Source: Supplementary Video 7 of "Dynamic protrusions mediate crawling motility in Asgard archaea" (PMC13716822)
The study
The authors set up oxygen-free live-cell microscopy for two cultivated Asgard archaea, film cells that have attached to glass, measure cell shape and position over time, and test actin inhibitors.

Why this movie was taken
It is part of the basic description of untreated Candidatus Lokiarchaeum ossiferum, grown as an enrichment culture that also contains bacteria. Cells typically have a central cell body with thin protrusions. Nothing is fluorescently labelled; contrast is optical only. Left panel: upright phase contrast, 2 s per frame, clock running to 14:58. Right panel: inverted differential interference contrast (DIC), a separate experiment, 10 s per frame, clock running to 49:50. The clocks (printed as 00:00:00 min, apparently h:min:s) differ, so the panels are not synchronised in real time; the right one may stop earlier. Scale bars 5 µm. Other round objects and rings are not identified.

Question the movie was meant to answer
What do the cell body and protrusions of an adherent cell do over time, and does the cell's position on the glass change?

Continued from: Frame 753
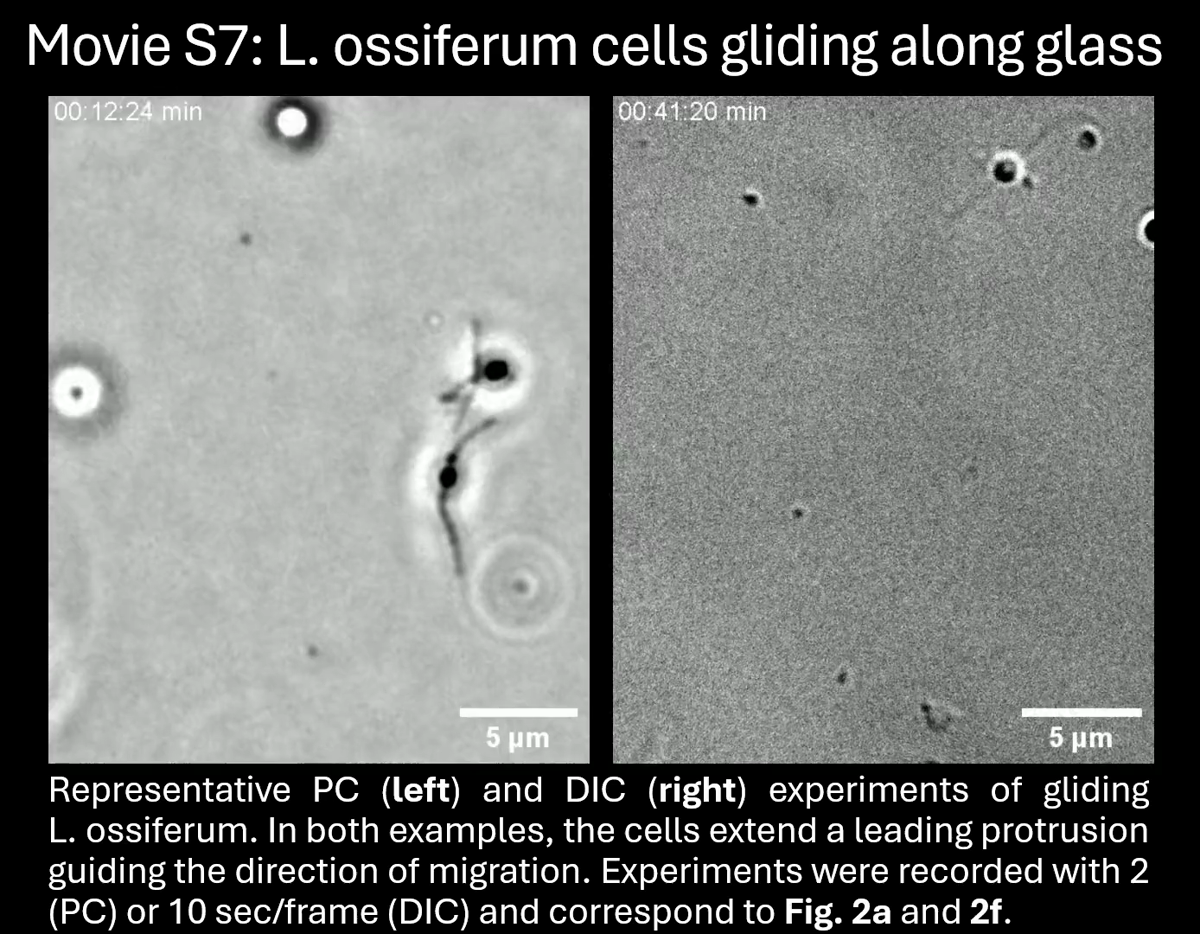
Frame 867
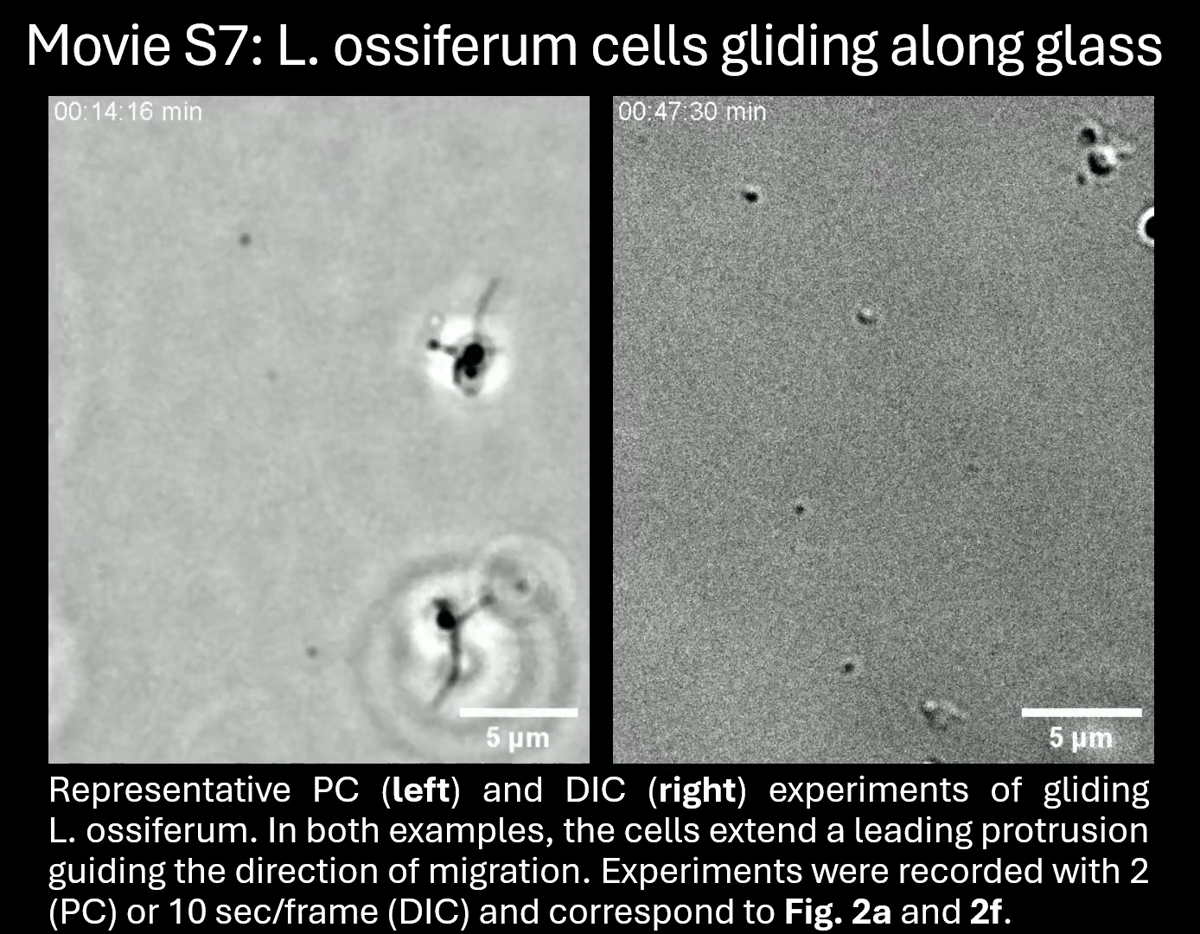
The phase-contrast cell makes a sustained run, with its front extending about as fast as its body advances. The body travels about 6 µm in 112 s, fastest between 13:02 and 13:38 (roughly 0.08 µm/s), while the leading arm stays near 4–4.7 µm and small neighbours stay fixed. The 3 µm tail collapses to a short stub between 12:40 and 12:42 as the body shifts 0.6 µm, yet progress continues, again suggesting that rear arms are dispensable for propulsion. Beads form near the base of the leading arm by 13:14, and a side arm grows out there by 13:26, reaching about 2 µm. The second cell has probably settled on the glass: from about 12:50 its body stays within a few tenths of a micrometre, in focus, moving its arms, as the gap widens to about 11 µm. Any earlier contact did not hold the two together.

The DIC cell gives its clearest release. Its front process straightens onto the fixed neighbour, about 4 µm away, while the opposed rear arm persists and the body edges slightly rearward, then stalls. Between 46:10 and 46:20 the body jumps about 3 µm to the neighbour and the rear arm vanishes. Traction along an anchored front arm, freed when the rear hold yields, would explain this. The process arched past the neighbour before straightening, so it probably belongs to the moving cell.

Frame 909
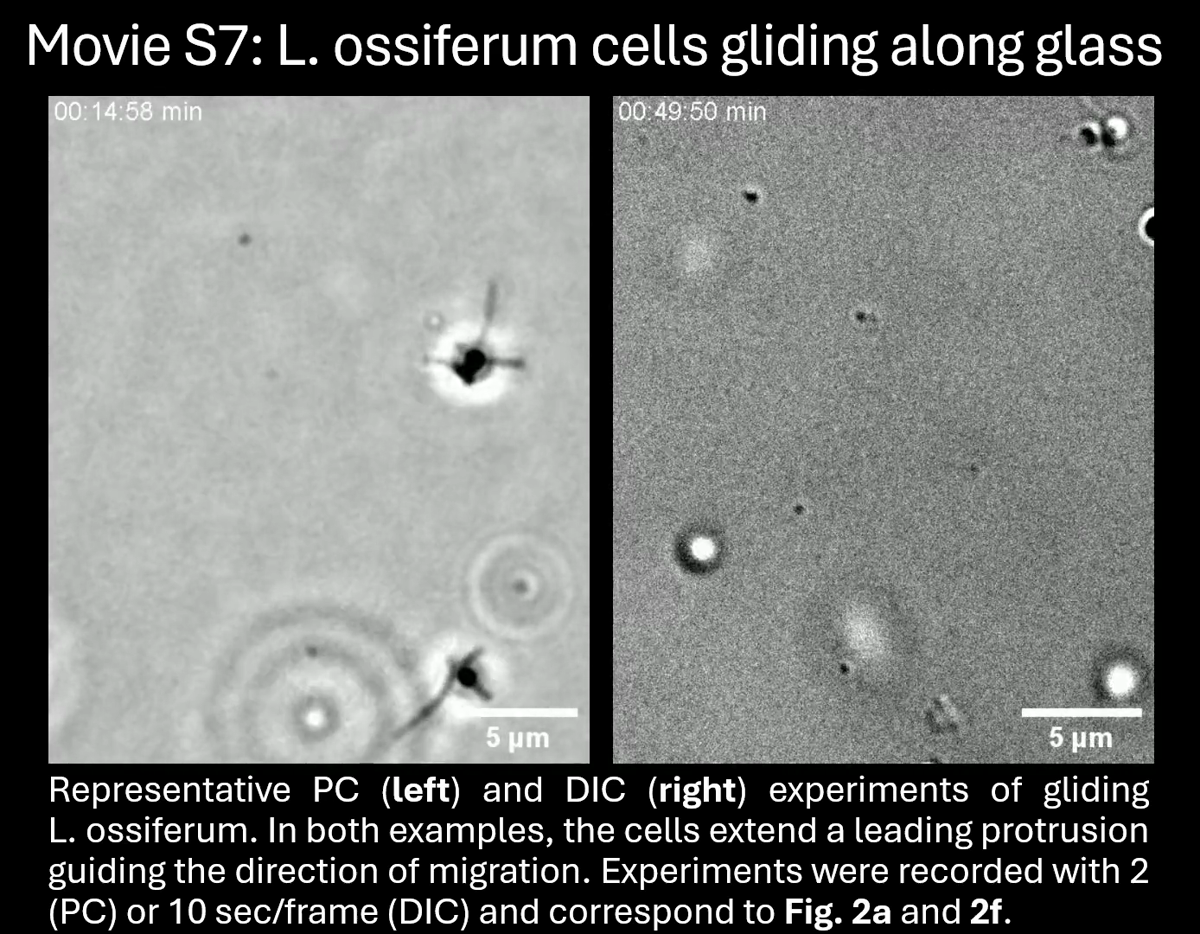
The phase-contrast cell ends with a stall and a sudden release. Until 14:30 its body stays nearly put while the leading arm extends from about 3.6 to 4.2 µm and bows. The long side arm loses its line by 14:28. From 14:32 the body lurches in three successive 2 s steps, for about 2.3 µm by 14:38 (roughly 0.3 µm/s), while the arm straightens and its tip advances only about 0.5 µm. The body moves largely sideways into line with the outer arm, as expected if a side hold yields and a tensed arm straightens. A passing particle may have helped, but small neighbours stay fixed. The body then wavers back and forth by 0.7–0.9 µm until 14:46, as if loosely held, with rear arms flicking in and out of view, and creeps forward by 14:58 with new short arms behind.

The second cell keeps sweeping its arms without moving its body. It seems recently settled, so arm motion alone does not produce gliding; a polarised front with grip and traction is probably also needed.

The DIC cell's body shifts only about 1 µm around its neighbour. No leading arm is clear at the end, so whether it is anchored there or between steps is unknown.

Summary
*Ca.* L. ossiferum moves over glass as a small cell body led by a thin protrusion. The arm extends and bends to a new heading, and the body follows. Sometimes the body steps forward as the arm shortens against a nearly fixed tip (left 5:54–6:02; right 5:00–5:20 and 9:20–10:20). Sometimes extension and body advance are nearly balanced (left 8:34–9:30, 12:24–14:16). Some steps are abrupt snaps that coincide with loss of a rear arm's hold (left 4:38–4:40; right 46:10–46:20). The phase-contrast cell first shuffled its arms (to about 1:52), then glided and steered until 6:18. It lost its front hold by 6:40, rebuilt a front by 7:44 on a new heading, and later overextended (10:20–10:34), ran about 6 µm and made a final jump (14:32–14:38). The DIC cell advanced stepwise to near the upper field edge, lay between two opposed arms, then jumped to a neighbour. Temporary grip at the front and yielding holds at the rear would explain this rhythm. Lokiactin could drive extension or traction, but filaments, adhesions and forces were not visible.

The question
The movie answers it clearly for these two cells. Protrusions lengthen, shorten, bend, fork, appear and disappear, while the compact body relocates in steps, usually along a leading arm. Position on the glass does change: from first to last frame the phase-contrast cell ends about 16 µm from its start in 15 min, and the DIC cell about 31 µm in 50 min. Small neighbours shift by only about 0.5 µm or less, so stage drift is excluded and bulk flow is unlikely. The left frames at 0:00, 6:02, 7:44, 10:34 and 14:58, and the right ones at 0:00, 20:00, 25:50 and 35:10, show this. The mechanism and how common gliding is remain unanswered, and some arm disappearances are probably tilting out of focus, because arms reverse contrast or return within seconds.

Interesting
1. Arms apparently change roles. By 12:24 (left) a side branch had become the tail, the DIC arm forked and one prong won (13:30–17:20), and the phase-contrast cell had repolarised by 7:44. Any arm may be able to lead, with grip deciding which one wins. I am moderately confident. Three-dimensional tracking of many cells, with labelled actin and membrane, could test this.

2. The body can snap forward when a rear hold appears to yield. At 4:38–4:40 (left) it moved about 1.8 µm within 2 s, after a 10 s standstill, as the rear tip came forward, with no particle nearby. Stored tension is plausible, and my confidence is moderate because adhesion was not seen. Faster imaging, glass of varied adhesiveness, laser cutting of front or rear arms, and actin inhibitors would help separate adhesion from force generation.

3. Arm motion can occur without gliding, and arms may grip objects. A second cell that probably landed about 12:06 swept its arms while its body stayed in place (left, to 14:58), whereas the DIC cell jumped about 3 µm to a fixed neighbour after a process had reached it. Arms might help cells reach partners, but confidence is low because the neighbour is unidentified. Species-specific FISH after filming, and optical-trap presentation of partner cells or beads, could test this.

